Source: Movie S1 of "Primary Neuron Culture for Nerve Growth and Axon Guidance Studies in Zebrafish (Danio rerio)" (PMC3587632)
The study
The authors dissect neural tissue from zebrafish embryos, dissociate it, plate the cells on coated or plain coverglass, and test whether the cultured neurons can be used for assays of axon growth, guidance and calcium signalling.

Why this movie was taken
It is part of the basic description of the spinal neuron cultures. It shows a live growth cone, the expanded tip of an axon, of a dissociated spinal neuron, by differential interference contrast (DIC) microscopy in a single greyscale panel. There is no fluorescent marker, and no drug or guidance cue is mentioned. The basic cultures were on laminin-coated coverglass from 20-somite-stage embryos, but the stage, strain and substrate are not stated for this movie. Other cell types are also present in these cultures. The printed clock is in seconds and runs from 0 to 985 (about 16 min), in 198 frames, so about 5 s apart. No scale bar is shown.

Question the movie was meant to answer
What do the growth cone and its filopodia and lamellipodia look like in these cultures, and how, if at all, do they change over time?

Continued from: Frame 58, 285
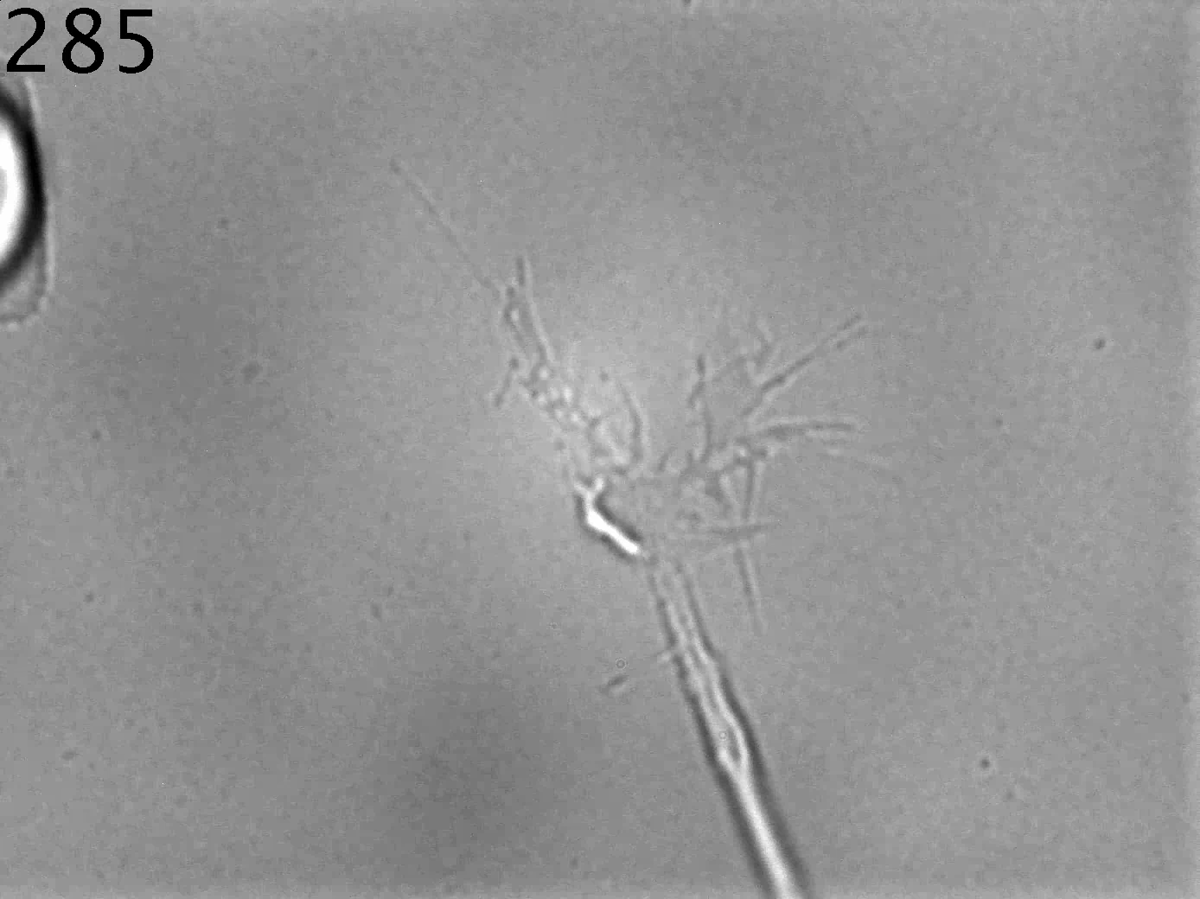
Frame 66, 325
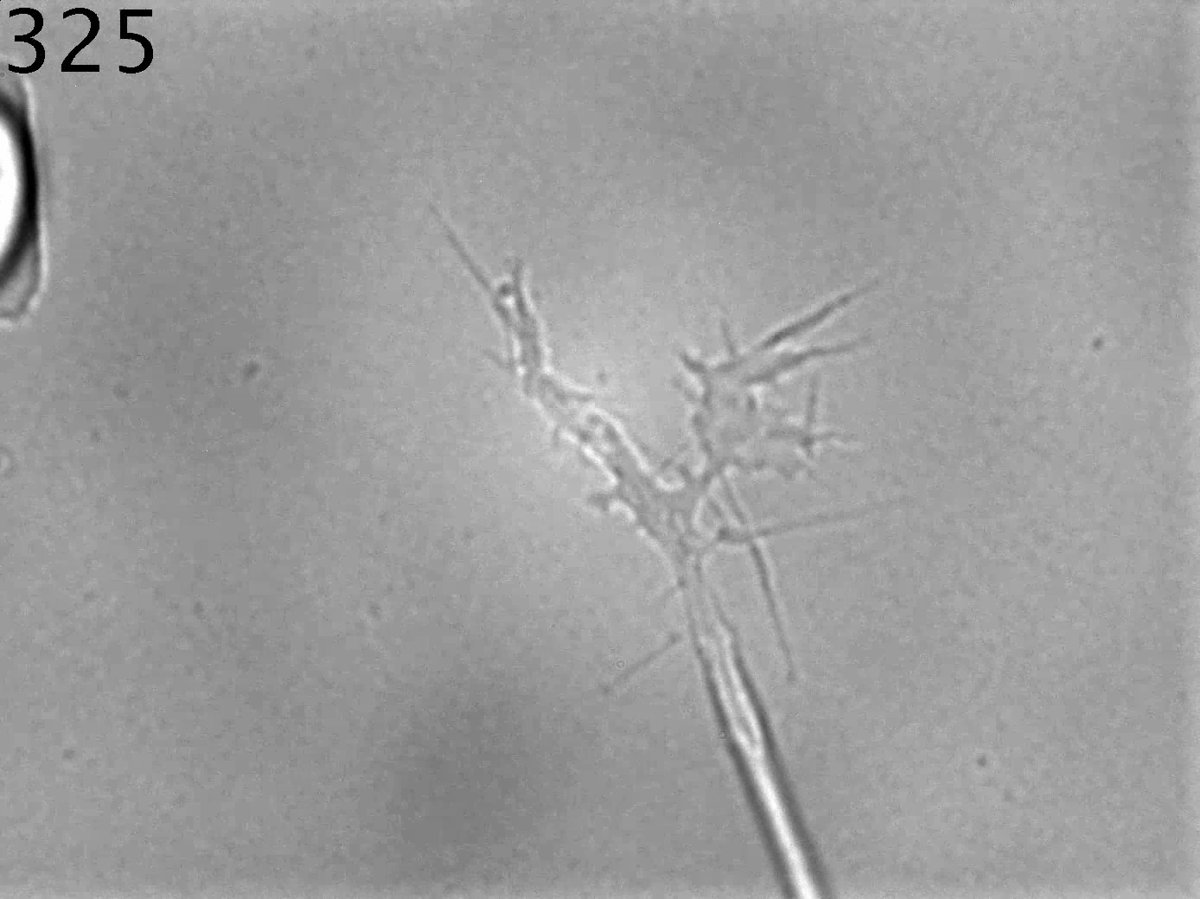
The growth cone is rebuilding its leading arm and separating more clearly into two competing lobes. The refractile fold at its rear edge shrinks at 290 and is gone by 300, leaving a flat edge that later becomes scalloped; this fits a folded veil relaxing or spreading. The thin, beaded leading process meanwhile refills into a broad, granular arm, probably as cytoplasm moves in. A focus shift around 300–305 hides fine filopodia, so their disappearance then is not retraction.

The stump's filopodium does shorten overall by about a third, while a side filopodium roughly doubles in length and the rearward-pointing one lengthens modestly. Veil partly fills between spikes in the side lobe, now joined through a narrower stalk.

The axon swings sideways toward that lobe, perhaps under its pull. The flank remnant's outer end stays at the spot where its retraction stopped, and a thin strand lengthens between this spot and the departing axon, as expected if the inner adhesion still holds.

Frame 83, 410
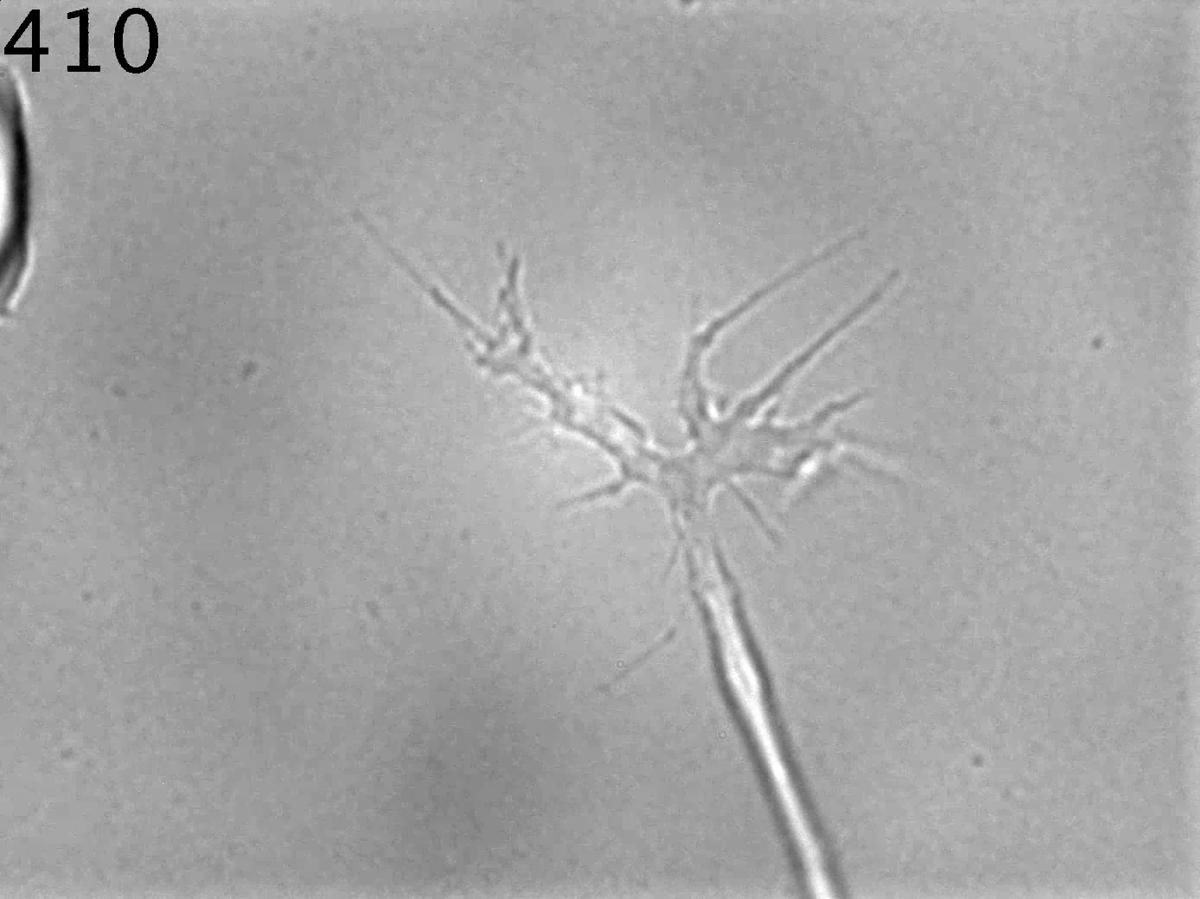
The growth cone is swapping its side filopodia for longer, forward-reaching arms, while both lobes stay active. The side lobe's veil contracts by about 355, with a refractile, probably folded edge, and resolves into a few tapering arms by 370. One inner arm, hooked at first, straightens and extends a thin filopodium from about 395, kinked by 410, probably by actin assembly at its tip. The lower arm spreads into a ragged veil after 380, and its base broadens into the cone's centre, so the earlier stalk-like separation of the lobes was temporary.

On the leading arm, the stump's filopodium shrinks while a new one grows from the arm's outer side, becoming the longest probe there. The rearward filopodium is gone by 355 and the side filopodium by 395; shorter ones then appear near the branch point.

The axon shaft reaches slightly farther forward. The flank remnant loses its visible link to the axon after 380 yet stays put, which fits substrate adhesion rather than support by the axon.

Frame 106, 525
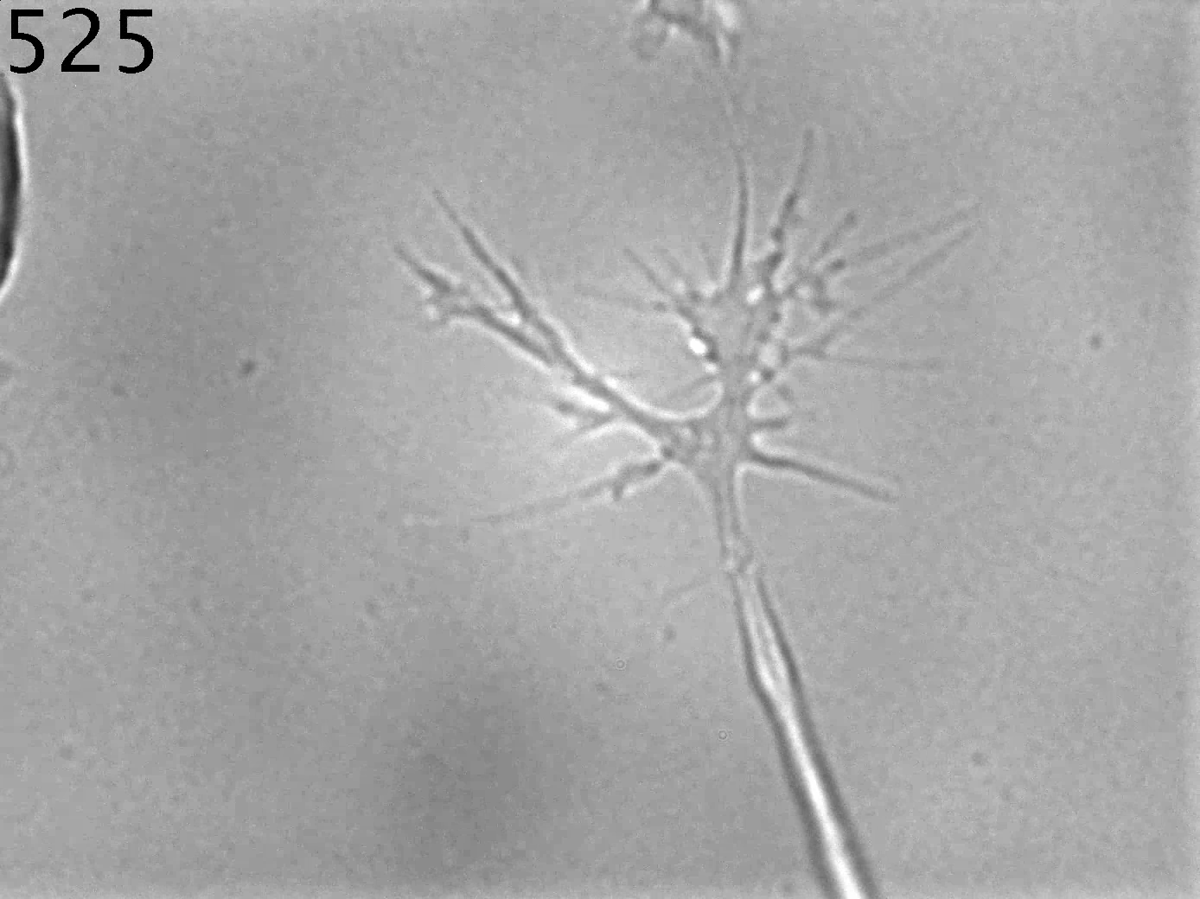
The growth cone now commits most of its protrusive activity to one forward lobe, giving its first clear advance. The inner arm ruffles and fills with veil from about 430, thickens into a granular stalk by 485, and by 525 carries a crown of filopodia, with refractile spots that are probably folded membrane. Actin-driven spreading followed by cytoplasm flowing in could build this.

A forward filopodium lengthens quickly after 470 and by 505 appears to meet a ragged object entering the field, perhaps another neurite or debris; the link persists at 525. Most of the lobe formed before this apparent contact, which therefore cannot have started its growth. Whether the filopodium pulls the object is unclear.

The old leading arm thins into two prongs without advancing, while a rear-side filopodium roughly triples its length by 470. The neck narrows behind the cone, continuing consolidation. The flank remnant shortens abruptly toward its axon-side end between 470 and 485, suggesting its outer adhesion finally failed.

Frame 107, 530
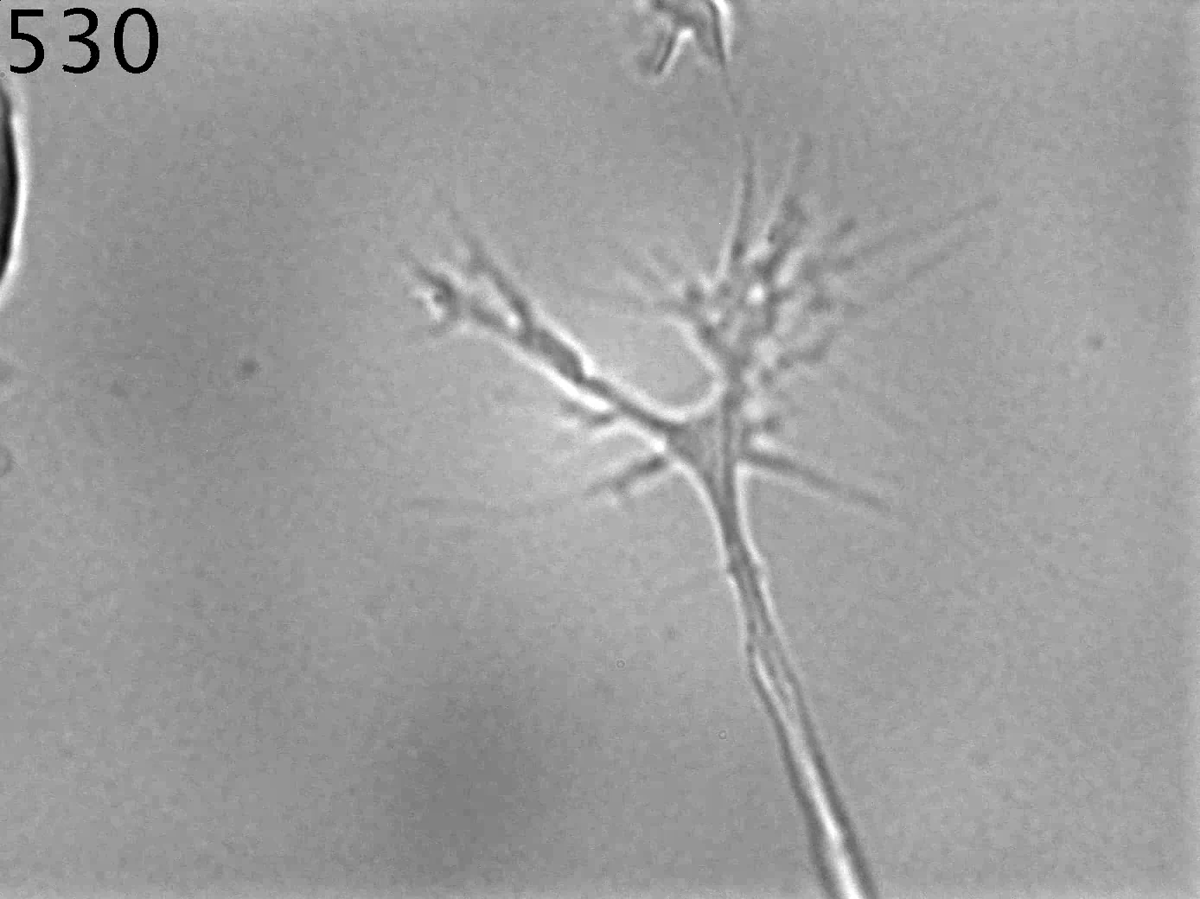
The growth cone keeps its two-armed layout over these 5 s. A focus shift blurs fine filopodia and changes the contrast of the whole neck and axon, so the neck's darker, smoother look and the fainter spikes are not evidence of consolidation or retraction.

One change probably goes beyond focus. On the old leading arm, the gap between the two prongs closes from its base, leaving a thicker, granular segment, while the prong on the side facing the forward lobe looks slightly shorter. The prongs may be zippering together, or cytoplasm may be filling the web between them.

The forward lobe keeps its crown, and its long filopodium still appears to reach the object ahead. That object changes from a looped to a forked outline, so it may be a motile neurite tip rather than inert debris, although defocus could contribute. The filopodium bows slightly instead of straightening, giving no sign of strong pulling. The longest rear-side filopodia also hold, and the cone makes no clear advance.

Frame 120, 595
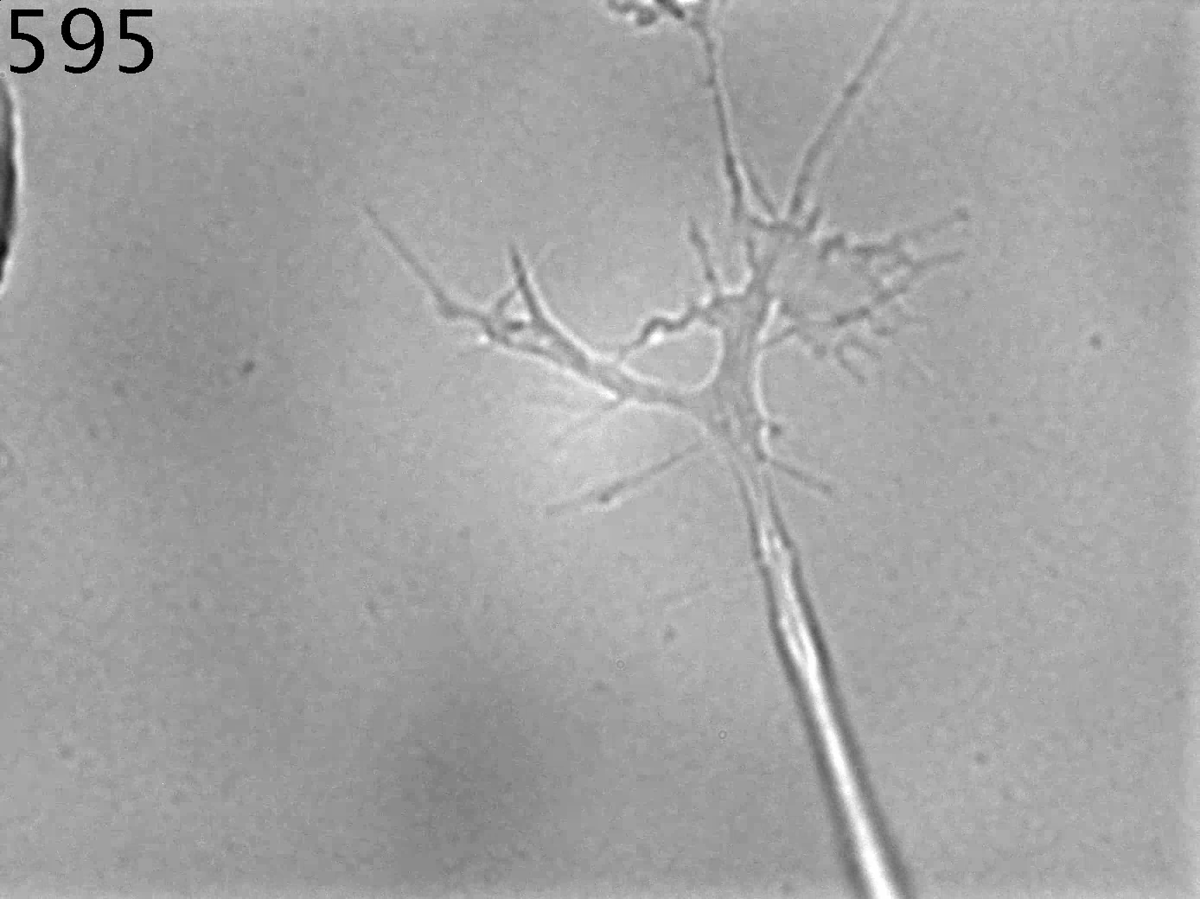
The growth cone is consolidating its forward lobe and pulling in probes at its rear. The forward stalk broadens into a smooth, cytoplasm-filled trunk, and veil fills among its side filopodia, leaving a scalloped, partly thickened edge. From about 560 a stout forward process outgrows its neighbours and leaves the field by 585, probably driven by actin assembly at its tip.

The link to the object ahead is hard to see at 560, then returns as a thicker, beaded strand. The object withdraws slightly instead of coming closer, so the cone is not visibly reeling it in.

An inward filopodium thickens, crumples and bends until its tip lies beside the old arm, as expected if it has lost tension. The old arm still extends a thin tip filopodium, and its prongs are separate again, so any zippering was brief. Both rear-side filopodia shorten steadily, while the axon straightens and swings sideways, consistent with pull from the forward lobe.

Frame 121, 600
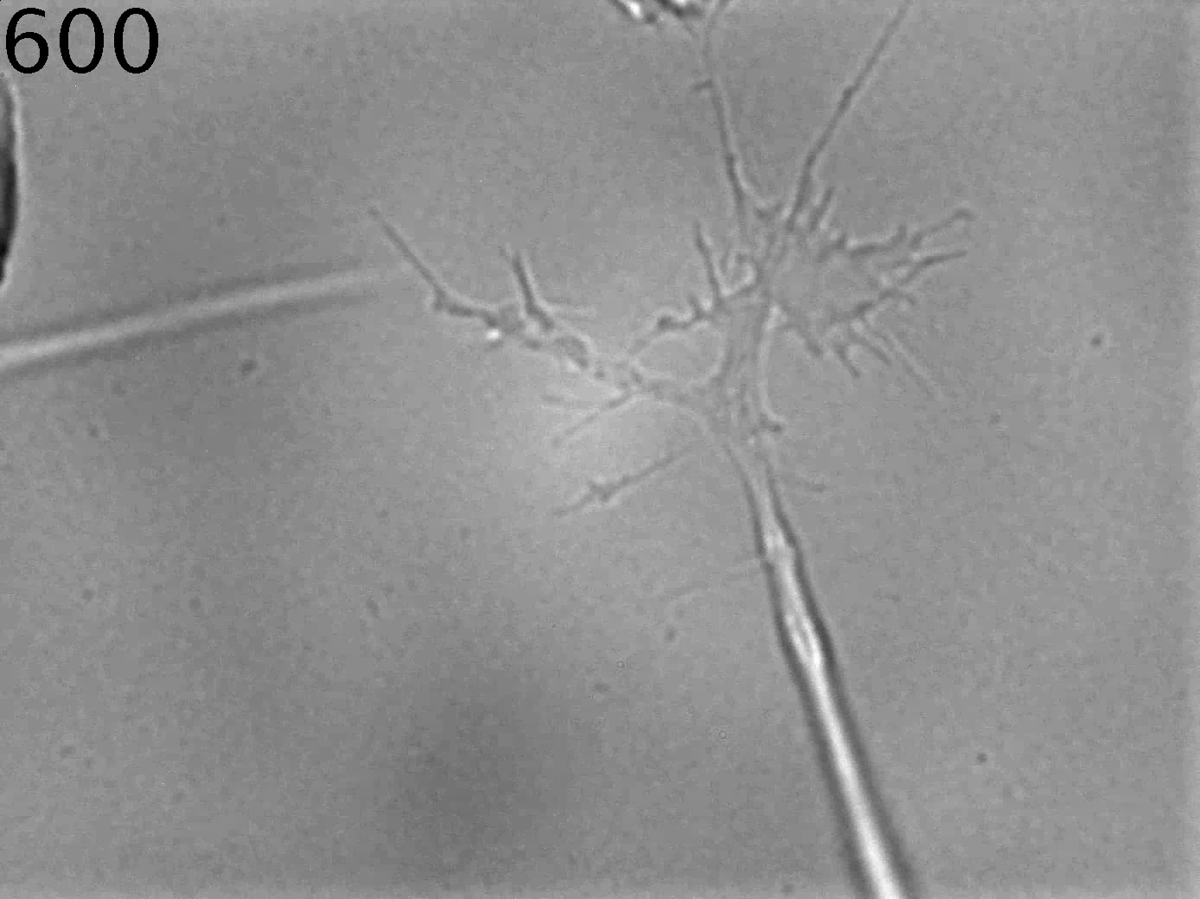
The growth cone keeps its two-armed layout and its forward attachments over these 5 s, with no clear advance. A focus change makes the old arm look thinner and more beaded and the rear filopodium near the neck fainter, so neither is good evidence of collapse or retraction. The stout forward process and the strand to the object ahead both hold. Fine filopodia on the forward lobe's outer side stand out more, though focus may account for much of that.

A long, blurred rod now enters the field, its end near the old arm's tip. It spans far too much distance in 5 s to be axon growth, and its blur puts it outside the focal plane, so it is probably a drifting fibre or an instrument. The arm's tip shows no clear response, and contact is not shown.

A faint strand beside the axon is a separate, thin neck filopodium that has lain ahead of the flank remnant since about 430. The remnant itself is still only a small spot, so its link to the axon has not visibly returned.

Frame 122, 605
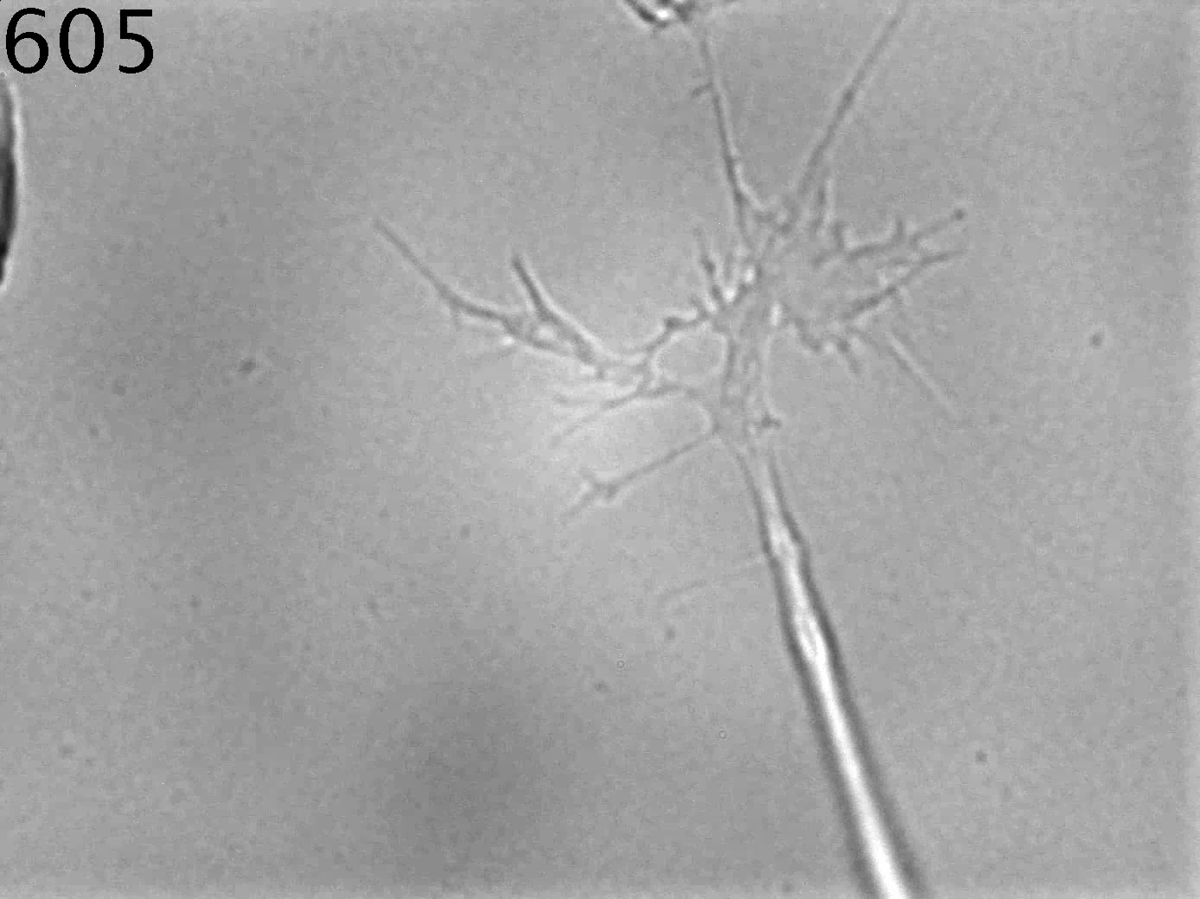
The growth cone keeps both arms and its forward attachments, while the old arm draws slightly back toward the centre. The arm's kink, outer tip and inner prong all shift a little inward, and the prongs look straighter and less beaded. Renewed rearward pull against weak distal adhesion could do this, though refocusing probably accounts for much of the smoother look.

The crumpled inward filopodium now appears to bridge to the old arm's base, closing a loop, but DIC cannot show whether they adhere. On the forward lobe's outer side, one straight filopodium reaches farther, probably through tip actin assembly with some help from focus. The rear filopodium again joins the neck continuously, confirming that its earlier faintness was not retraction; the thin neck filopodium and the spot left by the flank remnant also persist.

The blurred rod has left within 5 s, which rules out an adherent neurite. The arm's small shift coincides with its departure, but that does not show contact or a response to it.

